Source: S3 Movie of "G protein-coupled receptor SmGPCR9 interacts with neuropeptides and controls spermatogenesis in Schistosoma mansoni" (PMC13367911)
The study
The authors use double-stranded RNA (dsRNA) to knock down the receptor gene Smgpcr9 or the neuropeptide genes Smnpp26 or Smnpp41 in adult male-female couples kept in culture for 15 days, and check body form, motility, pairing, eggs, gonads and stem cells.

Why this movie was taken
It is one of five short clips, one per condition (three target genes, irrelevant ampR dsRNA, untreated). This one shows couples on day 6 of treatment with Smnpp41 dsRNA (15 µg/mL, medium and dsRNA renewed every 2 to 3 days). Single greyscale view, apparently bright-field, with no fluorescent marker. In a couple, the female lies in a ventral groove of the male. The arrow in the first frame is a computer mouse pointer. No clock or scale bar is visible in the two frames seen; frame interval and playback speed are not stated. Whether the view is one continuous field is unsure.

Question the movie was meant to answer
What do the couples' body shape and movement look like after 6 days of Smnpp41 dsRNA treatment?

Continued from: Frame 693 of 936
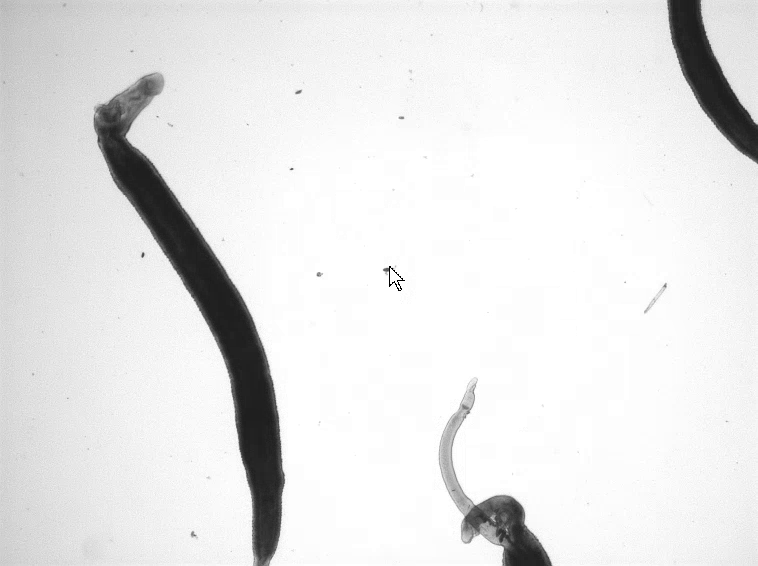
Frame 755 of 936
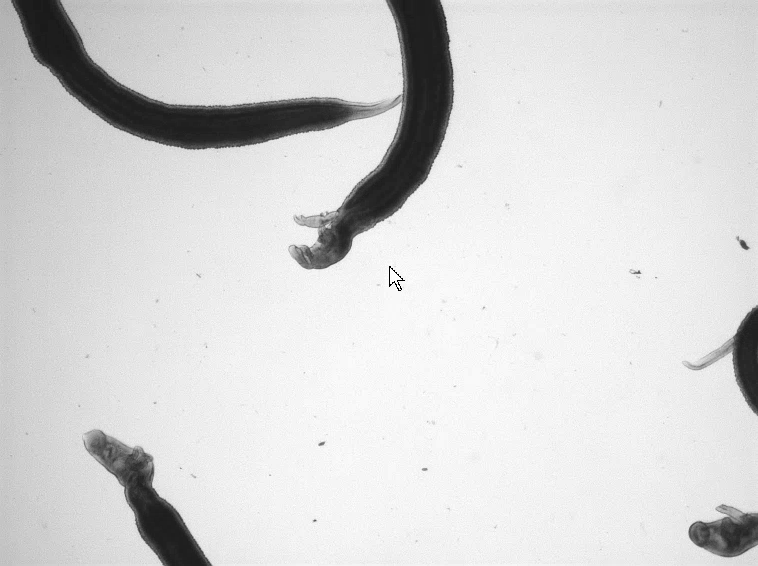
The fourth worm breaks its held head bend and sweeps the forebody to the opposite side. The bend deepens slightly through the first half of the interval, then the head swings upright quickly and continues more slowly until it points away from its former side. Longitudinal muscle on the old inner side probably relaxes as the other side shortens. The ventral sucker first sits at the outer corner, then protrudes on the opposite flank, outside the new bend. This suggests that the forebody also twists, perhaps by diagonal muscle, and makes a dorsal bend likelier both times. The neck behind the sucker also narrows, probably by circular squeezing.

The first couple, probably the owner of the curved trunk, has closed its body into a tight C. Its curve draws away from the stationary debris as the interval runs on, and in the last few frames a pale tail tip and a male head with a slender pale process at its neck appear side by side next to the coil. That process fits the female's exposed front, so the pair bends as one and is still joined; concave-side longitudinal muscle probably holds the curl.

The neighbouring female keeps her straight tip until she leaves view. The second and third worms return, the tail of one still against the trunk of the other; the slender, bumped process beside the second worm's hooked head now looks more like a female's anterior end, so that couple is probably joined.

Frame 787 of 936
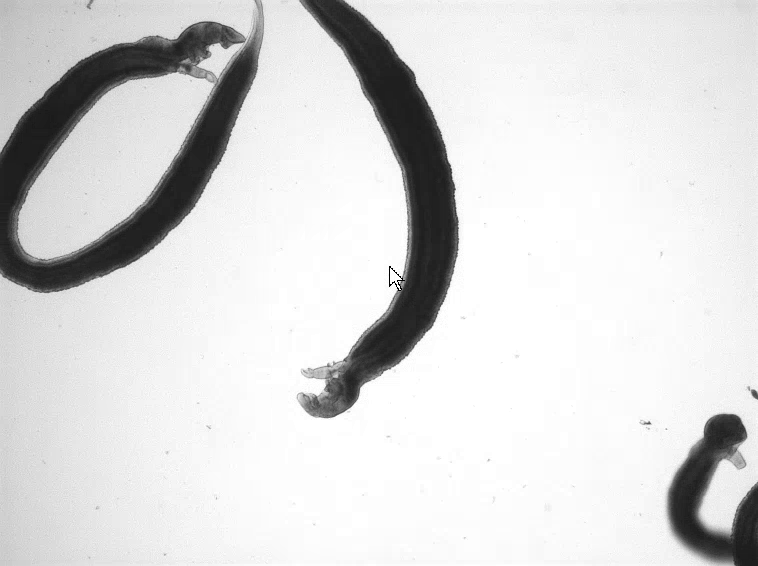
The third worm's tail breaks its contact with the second worm's trunk, and its whole rear body folds toward its own head. The swing is fast through about the first third of the interval, then slows, leaving a hairpin whose tail lies beside or over the head. The debris and second couple do not share it, so longitudinal muscle on the concave side is probably shortening. The easy release suggests the contact was incidental. A pale process with small bumps beside its head is probably a female's anterior end, making this another joined couple that bends as one.

The first couple, still curled, moves both of its ends. Its tail swings down until it reaches the neck region, nearly closing a ring, and then the male's head and forebody lift out of the focal plane and rear up beside the coiled trunk. In the last third the head hooks back toward that trunk, probably by circular-muscle lengthening followed by one-sided longitudinal contraction. The female's pale front rises with him, so she stays in the groove while he rears.

The fourth worm's forebody keeps tilting sideways until it leaves view. The second couple mostly holds its posture and the female stays exposed, so vigorous bending and steady tone coexist on day 6.

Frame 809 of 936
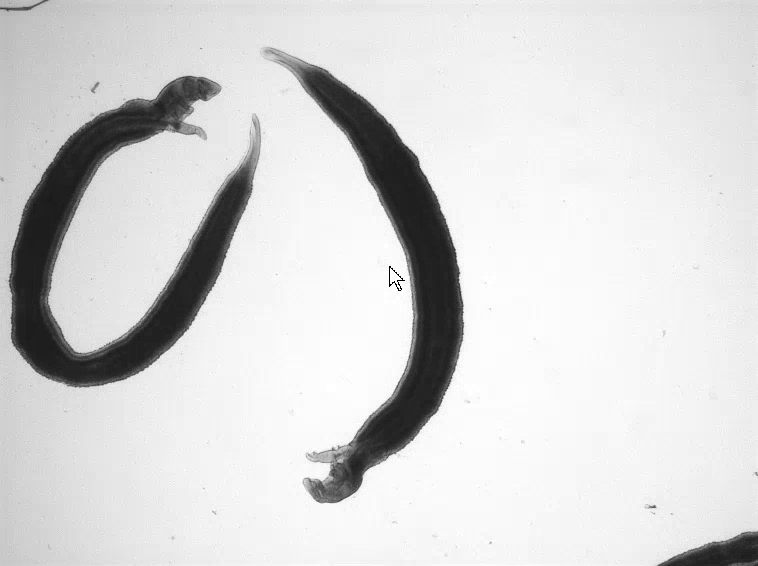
The third couple loosens its hairpin and then begins to tighten it again. Its tail and head separate: the tail draws back toward the bend while the head shifts away from it relative to the debris, and the gap keeps widening for most of the interval. In the last few frames the rear body swings quickly back toward the head, and the rounded bend becomes more angular. Longitudinal muscle on the concave side probably relaxes, then shortens again near the bend. The brief closeness of head and tail therefore led to no visible hold.

The probable female's anterior end stays exposed and bends at its tip early on, so she likely steers with her own longitudinal muscle.

The first couple's reared forebody comes down over its own coiled trunk. The male's head and the female's pale tip reach across to that trunk and briefly close a small loop with it; then the forebody stretches out, lies flatter and sharpens as it settles into the focal plane. No sucker attachment to the trunk is visible, and field movement then carries the pair out of view.

The second couple holds its long arc; its drawn-out, pale tail looks intact.

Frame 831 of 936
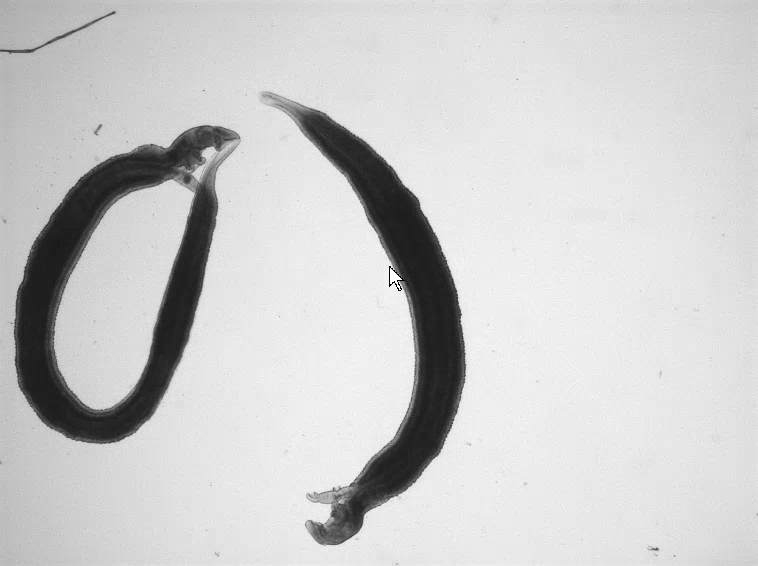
The third couple's male closes into a ring and probably grips his own tail tip with his oral sucker. His rear body swings in quickly during the first few frames, while the curled head extends to a pointed tip that meets the tail. The two tips then stay together to the end, even as the rear body slims and straightens and the pale tail is drawn taut from the head. Overlap without suction could look similar, but two tips that stay together while the body between them changes shape fit a grip better.

Ventral or concave-side longitudinal muscle probably shortens to close the ring, and the sharp bend rounds out. The later slimming fits circular-muscle squeezing, though a turn of the body could contribute.

The probable female's tip first projects past the male's tail, then no longer shows beyond it, so she may have withdrawn slightly or turned behind it. A dark spot in her neck could be gut contents or her ventral sucker.

The second couple holds its arc, its female still exposed.

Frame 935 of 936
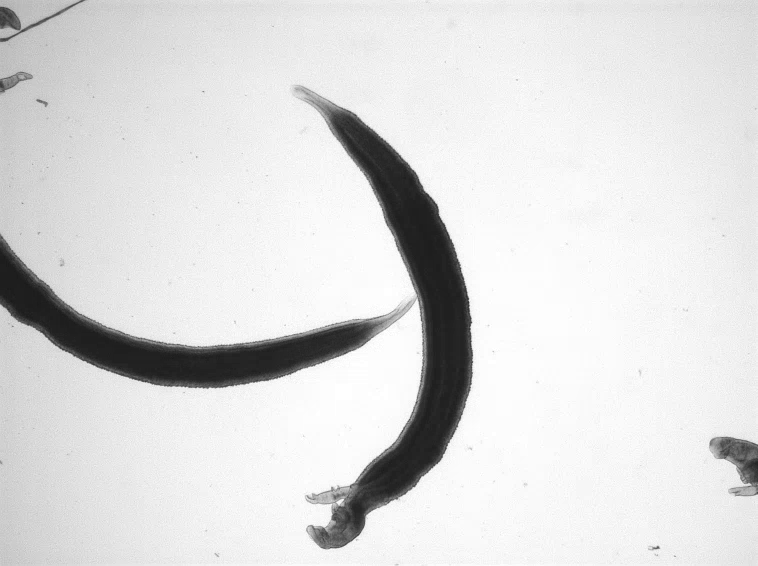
The third couple's male keeps hold of his tail while the ring widens, then lets go and uncurls. The tips stay together for about the first third of the interval, the tail still drawn taut to the rounded head, which makes oral-sucker grip likelier. After release, his head dips into the ring in an S-shape, then swings outward as the rear body opens into a shallow arc. Concave-side longitudinal muscle probably relaxes while the opposite side pulls. A constriction and then a crease appear along his trunk and smooth out, suggesting local wall contractions.

His partner's jointed-looking, tapered front is now clearly exposed and travels with him, so the couple survives even this large unbending; earlier she was probably hidden behind his tail. His tail ends against the second couple's trunk, whose rear shifts slightly away, pushed or bending itself.

The first couple, by its place among the debris, also keeps moving. A blurred, rounded fold of its trunk rears toward the viewer and swings aside, and then the male's head reaches in and lifts past stationary debris, so this is its own movement. The female's pale front projects below his ventral sucker and swings independently, so this pair is joined too. Day-6 couples thus remain paired and mobile.

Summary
A *S. mansoni* couple moves as two coupled muscular bodies: the male holds the female in his groove, while each partner steers its own anterior end. Circular muscle probably lengthens the body, and longitudinal muscle shortens and bends it. The first couple probed and flexed its wall in place (frames 1–143), then sent a sharp bend from about a quarter of the way behind the head almost to the tail tip, where it released (143–245). A fourth worm, with no visible female, reached, hooked and unfolded without a clear travelling bend (245–389). The neighbouring male repeatedly curled his head over his partner and lifted it, ending in a tight loop, while her arc barely changed (301–693). The fourth worm then swung its forebody to the opposite side (693–755). The first couple, identified by its place among the debris, came back curled into a tight C and reared its head over its own coil (693–809). The third couple folded into a hairpin, closed head to tail into a ring, and uncurled (755–935). Worms bent and reached more than they visibly crawled.

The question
On day 6 of Smnpp41 dsRNA, the worms are dark-trunked, with tapering, intact-looking tails and no obvious tegument damage. Four couples appear joined; the fourth worm's pairing is unresolved. All five worms or couples can bend, but two couples curled into a C, hairpin or ring (693–809, 755–871), and at least the third opened again. This is not the tight tail spiral seen in the study's Smnpp26 clip.

Two differences from the control clips stand out. In the untreated and ampR clips, male heads often spread the oral sucker into a flat disc that seems to hold the dish while the neck stretches; here no sucker spreads like that, and heads curl, rear or hook freely. The control fields also hold many egg-shaped bodies (about 11 and 24 per field), whereas this one averages fewer than one. Both are hints: each condition is one short clip, focus and lighting differ, the Smgpcr9 clip also has almost no eggs in view, and medium changes remove eggs. Bending alone is not a defect, because a Smgpcr9-treated couple also hooked and reopened, and the untreated worms bend strongly too. Published scoring treats dish attachment, motility and egg laying as separate readouts, none changed by ampR dsRNA (PMC10276032). The clip does not show knockdown efficiency, gonads or stem cells.

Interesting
1. Male heads here work free of the dish, and the neighbouring male curls his over the female again and again (331–693). Poor sucker attachment could leave the head without an anchor, turning a reach-and-grip cycle into curling; worms lying on their sides would look alike. I am moderately confident of the difference and unsure of the cause. Scoring attachment blind in all conditions, with side-view imaging of the suckers, would test it.

2. The third couple's male keeps his head and tail tips together while the tail is drawn taut, then separates them (811–869). His oral sucker probably gripped his own tail, which would mean the sucker can still grip tissue even if it does not hold the dish. My confidence is moderate, as overlap is possible. High-magnification imaging, and offering textured or vessel-like surfaces, would test it.

3. One bend travels backward (143–245), while another stays near mid-body (301–389). The nervous system may run separate wave and holding programs, or these may be variants of one. The travelling bend is clear in its midline curvature, but there is only one example of each. Curvature maps from whole-worm tracking, repeated after peptide addition and in controls, would test it.

